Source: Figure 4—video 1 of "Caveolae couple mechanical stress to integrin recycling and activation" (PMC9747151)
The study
The authors compare wild-type mouse embryonic fibroblasts with fibroblasts lacking caveolin-1 (Cav1KO), which have no caveolae (small plasma membrane invaginations), to ask whether caveolae influence integrins, the receptors that link the extracellular matrix to the cytoskeleton, when cells sense force.

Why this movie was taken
It is the wild-type (Cav1WT) member of a pair; the companion movie shows a Cav1KO cell. The cell expresses β1-integrin fused to GFP (green). No treatment is mentioned. Imaging is by TIRF microscopy (100x objective, 488 nm excitation, nominal penetration depth 100 nm), so the signal comes from at or very near the plasma membrane facing the coverslip. Single panel, one channel. The methods give 300 ms per frame for TIRF movies, but the file appears to contain repeated frames, so its real duration is unsure. No clock, scale bar or label is visible in the frames supplied; the genotype comes from the caption.

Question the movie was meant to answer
How does the β1-integrin-GFP signal in the TIRF plane of a wild-type fibroblast behave over time?

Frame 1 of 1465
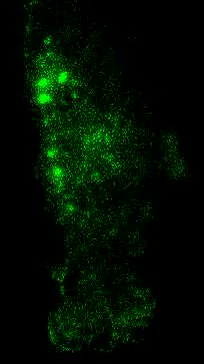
This fibroblast grips the matrix beneath it through β1-integrin, which pairs with an α subunit, binds ligands such as fibronectin outside the cell and couples through talin and vinculin to actin inside. Work in other adherent cells shows that this pool is never fixed: receptors diffuse in the membrane, become immobilised in adhesions, and are internalised and recycled through endosomes over minutes. Caveolae, which need caveolin-1, flatten to buffer membrane tension and can also affect integrin traffic; this wild-type cell provides the reference for cells that lack them. Because TIRF excites only a thin layer above the coverslip, β1-integrin-GFP reports receptor in the ventral membrane or in vesicles just beneath it, and a spot can brighten by recruitment, by vesicle arrival or by the membrane moving closer to the glass.

At the start, the cell holds most of its ventral β1-integrin as a faint, grainy pool across an elongated footprint, with a few much brighter, rounded concentrations, mostly along one flank, and a diffuse patch toward the middle. Their blob-like shape resembles clusters or near-membrane endosomal compartments more than the elongated streaks of mature focal adhesions, but one frame cannot decide between them. Whether they persist, move or exchange receptor is what the movie can test.

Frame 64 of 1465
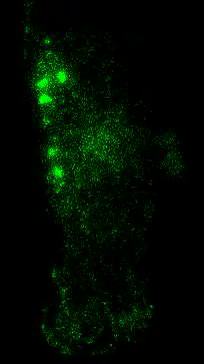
The fibroblast keeps two kinds of β1-integrin pool at its ventral surface, one stable and one short-lived. The five brightest concentrations along the flank stay in place with only small changes in outline, so whatever holds them, whether matrix and cytoskeletal attachment or a docked endosomal compartment, outlasts this interval.

A dimmer spot further along the same flank behaves differently: it holds for about the first dozen frames, fades over roughly the next ten and does not return. At the nominal frame rate that fade takes a few seconds at most, whereas focal adhesions in other fibroblasts disassemble over minutes or longer (PMC3136503). A vesicle moving deeper, out of the evanescent field, is therefore the likelier explanation. Fusion with the membrane and dispersal of its receptors remains possible, though no spreading flash is seen. Bleaching alone would not remove one spot while its neighbours stay bright.

The diffuse central pool persists, its grain changing no more than flicker.

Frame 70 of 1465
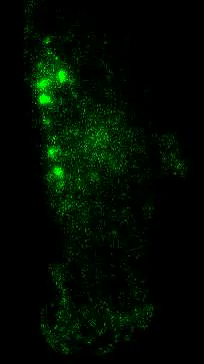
The fibroblast shows no clear redistribution of β1-integrin here. The five bright concentrations along the flank keep their places and nearly their outlines, and the weaker spot between the upper and lower groups also persists. That favours pools held by adhesion or by a tethered compartment over freely moving vesicles, but does not show whether individual receptors are exchanging within them.

Nearly all signal vanishes briefly between these frames and then returns in the same pattern. A cell could not remove and rebuild its whole ventral integrin pool so precisely, so this is an interruption in imaging or encoding, not detachment or endocytosis. It also means the file may not run continuously, which weakens the earlier "few seconds" estimate for the lost spot and the vesicle interpretation built on it.

A faint patch inward of the lowest concentrations looks slightly more distinct, but it is too close to the flicker to call an arrival.

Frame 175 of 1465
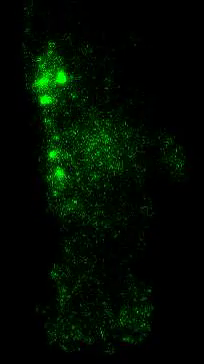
The fibroblast now remodels its ventral contact at one end while its main β1-integrin concentrations hold. At the lower end of the cell, β1-integrin-GFP signal along the corner on the bright-spot flank falls by roughly a third, while the opposite corner gains by a similar fraction, filling from a narrow band into a broader patch. The strip above the thinning corner first fills and then partly recedes, so this is not a simple retreat of one side. Because these changes build over many frames, they exceed flicker. Probably the thin cell margin is rising and settling in places, as actin-driven edges do in other fibroblasts. Local receptor gain and loss could look the same without a separate membrane marker.

The five bright concentrations stay, but the outer upper one loosens and spreads toward the brightest, until haze joins the two, while the brightest grows somewhat. That suggests local receptor redistribution or membrane settling between them. The other shifts are smaller than a spot width and mostly in a common direction, as drift would give. A small spot just above the lower pair becomes distinct and persists, suggesting local clustering or a vesicle docking. The central pool is unchanged.

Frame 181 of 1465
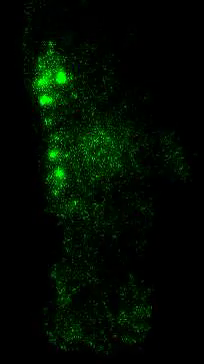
The fibroblast keeps the same ventral β1-integrin layout, with no clear gain, loss or movement of receptor. The five bright concentrations return in place with nearly the same outlines after another brief, near-total signal dropout. As before, that is too exact to be detachment and reassembly, so it is an imaging or encoding interruption. Their persistence still fits receptor held by adhesion or in a tethered compartment, without showing whether individual receptors exchange.

The fainter pools come back with a different grain, but their recent changes survive the gap. The small spot above the lower pair looks looser in this one frame yet keeps its overall strength, which supports a lasting cluster or docked vesicle. At the cell's lower end, the corner on the bright-spot flank remains thin, while the opposite corner looks patchier but is still fuller than before it was remodelled. Those changes were therefore more than flicker, although they still do not separate receptor traffic from membrane height.

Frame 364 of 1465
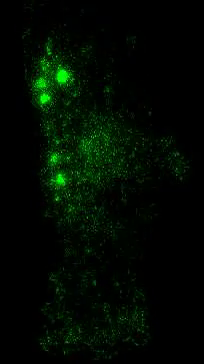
The fibroblast now shifts its β1-integrin concentrations relative to one another. The lower pair on the flank creeps gradually along the cell's long axis, away from the upper group, by roughly half a spot width, while the brightest upper concentration barely moves and two of its neighbours draw slightly closer together. Whole-cell or stage drift would carry all five equally, so it cannot account for this, and my earlier preference for drift does not extend to this interval. Adhesions slipping under actomyosin tension, tethered compartments being transported, or local membrane deformation could each do it.

The pools also gain and lose signal separately. The outer upper concentration condenses from a hazy patch into a rounded spot, then dims, while its brightest neighbour grows. The weak spot between the groups fades away. Uniform bleaching would not produce such divergence, so receptor exchange or local changes in height above the glass are more likely. At the cell's lower end the strip above the flank-side corner loses about 40% of its signal, while the corner itself holds and the central pool barely changes, so the margin is probably lifting or losing receptor locally.

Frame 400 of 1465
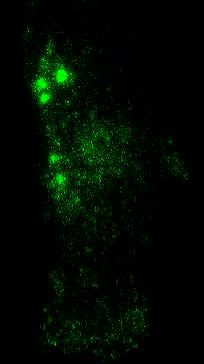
The fibroblast reloads one β1-integrin concentration while the others hold. The outer spot of the upper group, which had dimmed earlier, brightens steadily into a compact spot nearly matching its neighbour, which does not gain with it. Bleaching cannot raise signal, and a whole-cell focus change should lift its neighbours too. Local receptor recruitment, vesicle delivery, or that compartment or patch of membrane moving closer to the glass are left. Dimming then refilling at one place suggests a lasting site whose content or height varies, rather than an adhesion being dismantled.

Just below the lower pair, a loose, grainy patch of β1-integrin gradually becomes fuller, while the lowest bright spot looks slightly softer. Receptor could be spreading from the spot, but no track links the two, so separate local gain or membrane settling is equally possible.

The lower pair's creep has essentially stopped, so it was not steady transport. The central pool looks patchier, with a faint dark gap in the last frame that is not yet distinguishable from flicker.

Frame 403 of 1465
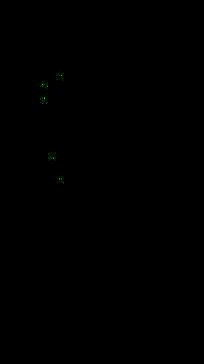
The fibroblast gives no readable sign of changing its β1-integrin here. The whole ventral signal, from the flank concentrations to the central pool and the cell's lower end, disappears together within two frames. Endocytosis or detachment would be expected to leave an uneven, spreading loss, so this is most likely another imaging or encoding interruption like the earlier two.

The faint traces at all five concentrations are square, speckled compression residue left where the signal had been strongest. They do not show a receptor pool that resists removal while the diffuse one leaves, nor can their brightness be used to compare the spots.

The useful test comes when signal returns: if the refilled outer spot and the fuller patch below the lower pair reappear as they were, those changes belong to the cell. If they differ, the gap in the record could hide receptor exchange or a change in membrane height.

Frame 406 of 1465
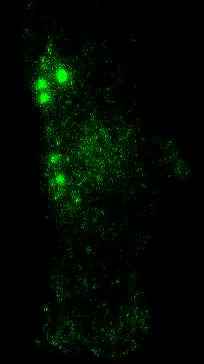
The fibroblast still has its five β1-integrin concentrations, and they return after the dropout at the same places along the flank. The cell did not detach or internalise this pool and rebuild it; as before, the record was interrupted.

The test I set favours a cellular origin for the refilling. The outer spot of the upper group comes back compact and close in strength to its neighbour, so its gain was not a passing flicker. It still does not separate receptor recruitment from vesicle delivery or a change in height above the glass. The loose β1-integrin patch below the lower pair also returns, with a small brighter speck on its inward side, but its grain is too unstable to show that receptor spread from the lowest spot.

The central pool is again a continuous, grainy patch without an obvious dark gap, so the gap noted earlier was probably flicker rather than local receptor loss or membrane lifting.

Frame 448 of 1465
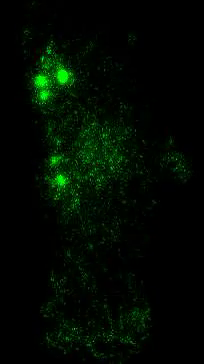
The fibroblast keeps loading one β1-integrin concentration while its nearest neighbour declines. The outer spot of the upper group grows fuller, overtaking the spot just below it, which shrinks gradually; the brightest spot stays strong. Opposite trends so close together argue against bleaching or a whole-cell focus change. Receptor could be passing from one to the other, but no bridge or carrier is visible, so independent exchange or local changes in height above the glass are equally possible.

These two spots also edge together toward the upper end of the cell by a fraction of a spot width, while the brightest spot holds and the lower pair barely moves the other way. That fits a shared tether or locally deforming membrane better than whole-cell drift, so the refilling site is lasting but not fixed.

The small speck inward of the lower pair persists briefly, then fades into the grain, probably a short-lived cluster or vesicle. The central pool and lower end change only within flicker.

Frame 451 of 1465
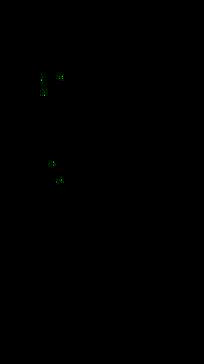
The fibroblast shows no readable change in its β1-integrin here. Signal from all five flank concentrations, the central pool and the lower end disappears together within about two frames. Endocytosis or lifting of the ventral membrane would be expected to take pools at different rates, and the bright concentrations have outlasted every earlier dropout, so another imaging or encoding interruption is much the likeliest cause. The blocky speckles left at the five sites are compression residue, not receptor that the cell has retained, and they cannot show whether the outer upper concentration is still stronger than its declining neighbour.

That imbalance was the clearest recent sign that the sites behave independently. If it returns intact, local receptor exchange or a local height change remains the best reading. If the two spots come back more alike, the change could have happened in the gap and should not be read as a sudden redistribution.

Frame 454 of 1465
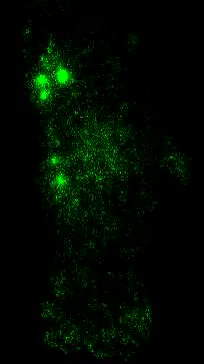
The fibroblast still holds its β1-integrin unevenly across neighbouring sites, with no clear redistribution over this interval. All five flank concentrations return where they were. The outer spot of the upper group is again fuller than the smaller spot just below it, and the brightest concentration remains strongest. The imbalance therefore outlasted the gap in the record, which supports local receptor exchange or a local change in height above the glass, and again argues against detachment or wholesale endocytosis during the dropout. It still does not separate those two, or show receptor passing between the sites: the haze joining the pair could simply be their overlapping halos.

The lower pair also keeps its spacing, as expected if each site is held by adhesion or a tethered compartment. The central pool, the faint patch on the opposite flank and the cell's lower end are too grainy for any difference to be assigned to receptor traffic.

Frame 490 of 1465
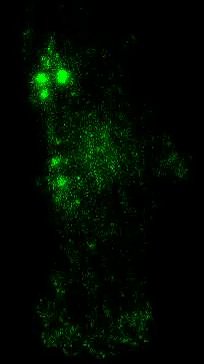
The fibroblast now loses signal from the lowest β1-integrin concentration on the flank while the upper group mostly holds. That spot softens and dims steadily through the interval, its peak falling by about a quarter as it broadens slightly. The total over the spot falls less, so part of the change is receptor spreading within the site, or the site rising a little in the evanescent field, rather than outright removal. The loose patch just below it varies without a clear net gain, so nothing shows the lost receptor arriving there.

The other member of the lower pair broadens inward in several frames, perhaps from a small neighbouring cluster or vesicle, without clearly brightening. Meanwhile the brightest upper concentration is steady and the outer one stays full, so general bleaching or defocus explains the local decline poorly.

The smaller spot beneath the outer one keeps declining slowly, so the imbalance between those two sites is still widening. The lower pair also resumes a slight creep away from the upper group. The central pool and lower end change only within flicker.

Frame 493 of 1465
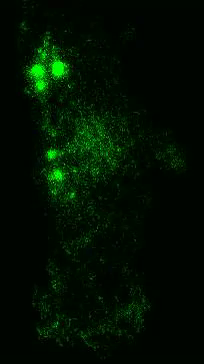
The fibroblast keeps its ventral β1-integrin layout, and nothing here shows it redistributing receptor. Within two frames the five flank concentrations, the central pool, the opposite-flank patch and the lower end all shift the same way by roughly half to one spot width, with spacing nearly unchanged. Migration or adhesion slippage would take longer and deform the pattern, so this is a join in the record: the display changes in the same step, the empty area outside the cell lightens, and the Cav1KO companion breaks at the same frame. How much time the join skips is unknown.

The concentrations also brighten together, most noticeably the lower pair, but the change of display scale raises everything, so this is not recruitment and signal before and after cannot be compared directly. The lower pair is also sharper, with the lowest spot compact again, which a refocus or a gap in time could give. It is not evidence that the spot reloaded.

Its compact return does show that the site was not dismantled. The outer upper spot still exceeds its smaller neighbour, so that imbalance survives the jump.

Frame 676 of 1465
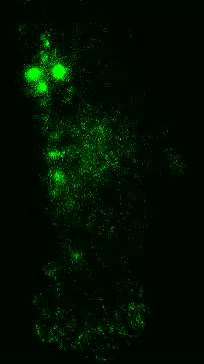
The fibroblast gains a β1-integrin spot between the lower pair and the cell's lower end, where only faint grain lay before. The spot is present early on, strengthens, creeps nearly two of its own widths toward that end, then softens into a loose patch that edges part of the way back. Compact onset, movement and fading suit a vesicle or tubule carrying receptor beneath the membrane, perhaps along microtubules; the partial return fits tethering or back-and-forth transport better than steady delivery. A sliding adhesion cluster is also possible, and fading could mean dispersal or a rise out of the evanescent field.

The outer upper concentration moves gradually outward and toward the lower end by a fraction of its width, while the brightest one barely moves, so these sites are tethered separately. The upper member of the lower pair weakens and stretches inward into a short streak, through receptor redistribution or a neighbouring compartment.

The central pool and opposite-flank patch fade, plausibly partly by bleaching. The brightest concentrations look saturated on this display, so I overused their steadiness as evidence against bleaching.

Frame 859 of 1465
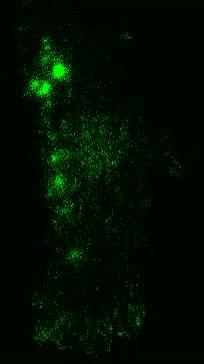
The fibroblast unloads the outer upper β1-integrin concentration that it had earlier refilled. This site stays strong while creeping a small fraction of its width toward the cell's lower end, and is at full strength just before it collapses, within about 40 frames at the start of the last third of the interval, to a small, ragged remnant beside its neighbour. The neighbour stays nearly level throughout, so it did not visibly take up what the outer site lost. Dispersal, internalisation or a local rise out of the evanescent field fits better than transfer between the two. The brightest concentration is steady through the collapse, so abrupt whole-cell defocus is unlikely, though saturation could hide small losses there. Creep before dimming, followed by a rapid loss, suits a mobile compartment or a slipping adhesion better than a fixed anchor.

The new spot above the lower end fades, then reappears at nearly the same place. This weakens my reading of it as a passing vesicle; a recurrent docking site or local membrane-height changes now seem likelier. The upper member of the lower pair contracts from a streak to a spot, then loosens. The central pool shows no clear redistribution beyond its grain.

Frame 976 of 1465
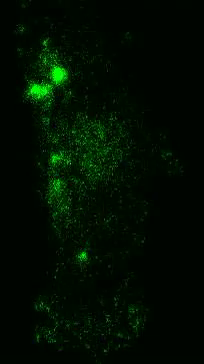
The fibroblast refills the outer upper β1-integrin site that it had just emptied. The remnant recovers only slightly at first, then fills quickly in the middle of the interval and becomes the stronger lobe, and the pair ends as one broad, two-lobed concentration. The smaller neighbour changes little, so it was probably not the source. The brightest concentration shrinks over the same period, which makes exchange across the upper group conceivable, though no receptor is seen crossing and local tilting in the evanescent field could imitate it. My earlier "unloads" should not imply dismantling: the site is still usable.

Near the lower end, the isolated spot weakens slightly while drifting inward by about half a spot width, then reloads to about three times its earlier strength as it jumps about a width toward the lower end. It dips sharply, then recovers as a compact point. Such swings at nearly one place fit a compartment bobbing in depth or successive arrivals at nearby sites better than a steadily anchored adhesion.

On the flank, the lowest spot softens and the gap to the patch below fills with haze. Spreading receptor or separate membrane settling could explain this. The central pool shows no clear change.

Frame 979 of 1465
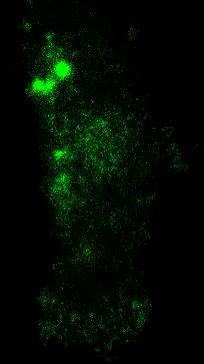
The fibroblast gives no reliable evidence of redistributing β1-integrin here. The flank concentrations, central pool and lower end all shift together by roughly half a spot width with their spacing nearly kept, which migration or slipping adhesions would not do so abruptly.

The isolated spot near the lower end, compact a moment ago, drops to faint grain, while the outer upper site and its neighbour look more clearly like two separate lobes. A vesicle leaving the evanescent field could dim one spot this way, but the loss coincides with the jump and cannot be timed or assigned to traffic.

This jump and the one near frame 493 fall about one-third and two-thirds through the file, each comes with a change of display scale, and the Cav1KO companion breaks at the same frames, so three recordings have been joined. The cell does not return to an earlier state: the two-lobed upper group matches the moments just before the jump, not the start of either earlier segment, so this is no replay. The record is in order, but time may be missing at each join, and signal should not be compared across them.

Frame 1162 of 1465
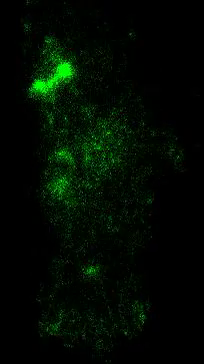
The fibroblast now links two upper β1-integrin concentrations that had been distinct. The small neighbour of the outer spot loses its rounded shape and stretches toward the brightest concentration, becoming a narrow strand by about two-thirds of the way through and a continuous bridge by the end. The two end spots stay in place, so converging halos explain the bridge poorly. A tubular endosomal compartment, of the kind that recycles integrin in other cells (PMC8353527), or a membrane ridge settling toward the glass is likelier; an elongating adhesion is possible. The bridge makes exchange between these sites more plausible, but no receptor movement along it is visible. A brief dropout near frame 1117 does not create it, since the strand looks the same on either side and fills further afterwards.

Near the lower end, the isolated spot sharpens, shifts, fades out, then reappears more than one spot width closer to that end, about two widths from where it began. It dips once more before steadying. The gap favours a vesicle changing depth, or a second arrival, over a sliding adhesion.

The upper member of the lower pair spreads inward into an arc, while the central pool changes only within its grain.

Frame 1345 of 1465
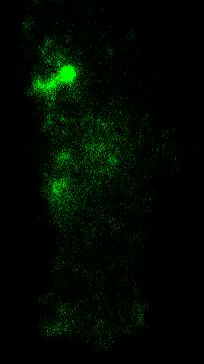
The fibroblast blinks one β1-integrin site near its lower end off, on and off again. The isolated spot is steady at first, vanishes within about three frames just after frame 1204, and returns some ten frames later at nearly the same place, quickly rising to a larger, brighter point than before. It holds for about 40 frames, then disappears within three frames just after frame 1258 and has not returned. Bleaching cannot reverse, and adhesions in other fibroblasts usually disassemble over minutes (PMC3136503). The on-off behaviour at one place suits an endosome bobbing into and out of the evanescent field better than a single fusion. Fusion remains possible for the final loss, but it would be expected to spread receptor outward in the membrane, as seen with a pH-sensitive β1-integrin tag (PMC5603536), and no halo is seen.

In the upper group, the outer spot loosens, briefly recovers, then dims, while the bridge persists and the brightest concentration becomes fuller. Receptor drawn along a tubule could do this, as could local tilting of the membrane; no flow is resolved. The bridge outlasting the outer spot's decline makes overlapping halos an even poorer explanation for it. The opposite-flank patch fades while the central pool barely does, so bleaching explains it poorly; slight lifting is likelier, though the display may exaggerate losses in faint areas.

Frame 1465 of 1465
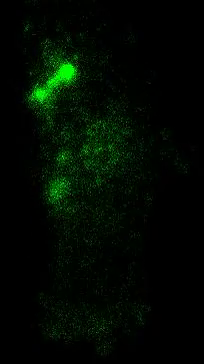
The fibroblast ends by swinging and reloading the outer arm of its upper β1-integrin structure. The outer spot first rebounds briefly, then weakens almost to nothing while the bent bridge holds. Late on, the arm straightens, and in the last 20 frames or so a compact spot forms at its far end, more than half a spot width toward the cell's lower end from where the outer spot had been. The brightest concentration moves only slightly, and the other way, so this is not drift. An arm pivoting about one anchored end suits a flexible endosomal tubule, perhaps pulled by motors, better than a matrix-bound adhesion. A vesicle arriving, or membrane settling there, could also produce the new end spot. My picture of a lasting site that refills in place now looks too fixed.

The lowest flank spot stays broad and hazy, fluctuating without a clear trend, while the isolated spot near the lower end does not return. Through the whole record, this wild-type cell keeps a few long-lived β1-integrin concentrations whose content or height fluctuates. The Cav1KO companion cell rearranges its bright patches more, but one cell of each genotype cannot credit that difference to caveolae.

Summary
This wild-type fibroblast keeps β1-integrin at its ventral surface as a faint, broad pool plus five bright concentrations along one flank. In other cells, ligand binding and talin-linked actin hold such receptors in adhesions, while endosomes recycle them. Here the concentrations last but are not static. The outer upper site spreads toward the brightest by 175, condenses, dims by 364, reloads by 400-448, collapses at about 799-844 and refills at about 907-934. Its smaller neighbour declines as it reloads (400-490) but stays nearly level through the later collapse and refill, then stretches into a bridge by 1162; by 1465 the group is one straight arm with two bright ends. The lower pair creeps slightly away from the upper group (181-490) and persists, though its lowest member ends broad and hazy. An isolated spot near the lower end appears after 493, moves, fades and returns several times, blinks off at about 1207-1213, and vanishes for good between 1258 and 1261. The diffuse pools weaken, plausibly partly by bleaching. Five brief dropouts interrupt the record, and whole-pattern jumps with a change of display scale at 493 and 979 show that three segments were joined, so signal cannot be compared across the joins. With repeated frames possible, frame numbers cannot be turned into rates.

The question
The movie answers partly. In this cell, β1-integrin near the coverslip stays concentrated at a few long-lived flank regions whose signal, shape and position fluctuate (frames 1, 364, 859, 1465), while at least one spot is transient (bright at 1255, gone by 1261). The dropouts (such as 451) are recording interruptions, because the pattern returns intact and the Cav1KO movie has them too. TIRF with one label cannot separate receptor recruitment or exchange from changes in height above the glass, or adhesions from near-membrane endosomes. Rounded, mobile, bridging shapes favour endosomes for some structures without proving it. The Cav1KO companion cell also carries bright β1-integrin patches, and they rearrange more within each segment than those here. That is one cell against one, so it suggests a difference but does not show what caveolae contribute.

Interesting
1. The upper sites join into a bridge and then a straight arm (1162-1465), with one end nearly fixed and growing fuller. This could be a tubular recycling endosome carrying β1-integrin; integrin recycling depends on such tubules in other cells (PMC8353527). Confidence is moderate for one connected structure, low for its identity. Test with Rab11 or EHD1 for recycling tubules and paxillin for adhesions, and depolymerise microtubules.

2. The outer upper site empties and refills (799-844, 907-934) while its neighbour stays nearly level, so simple shuttling between the two is unlikely despite their opposite trends at 400-490. Local height changes or exchange with a deeper compartment could explain it. Confidence is high for the emptying and refilling, low for the mechanism. Photoactivate β1-integrin at the site and follow where it goes, with multi-angle TIRF to measure height.

3. The isolated spot near the lower end switches off and on within a few frames before its final loss (1204-1261). Its reappearance at almost the same place favours a compartment changing depth over a single fusion, though repeated arrivals or a final fusion remain possible. Confidence in the blinking is high, in the mechanism low to moderate. A pH-sensitive extracellular tag on β1-integrin, already used to see fusion in fibroblasts (PMC5603536), with simultaneous TIRF and deeper imaging, would distinguish fusion from retreat.

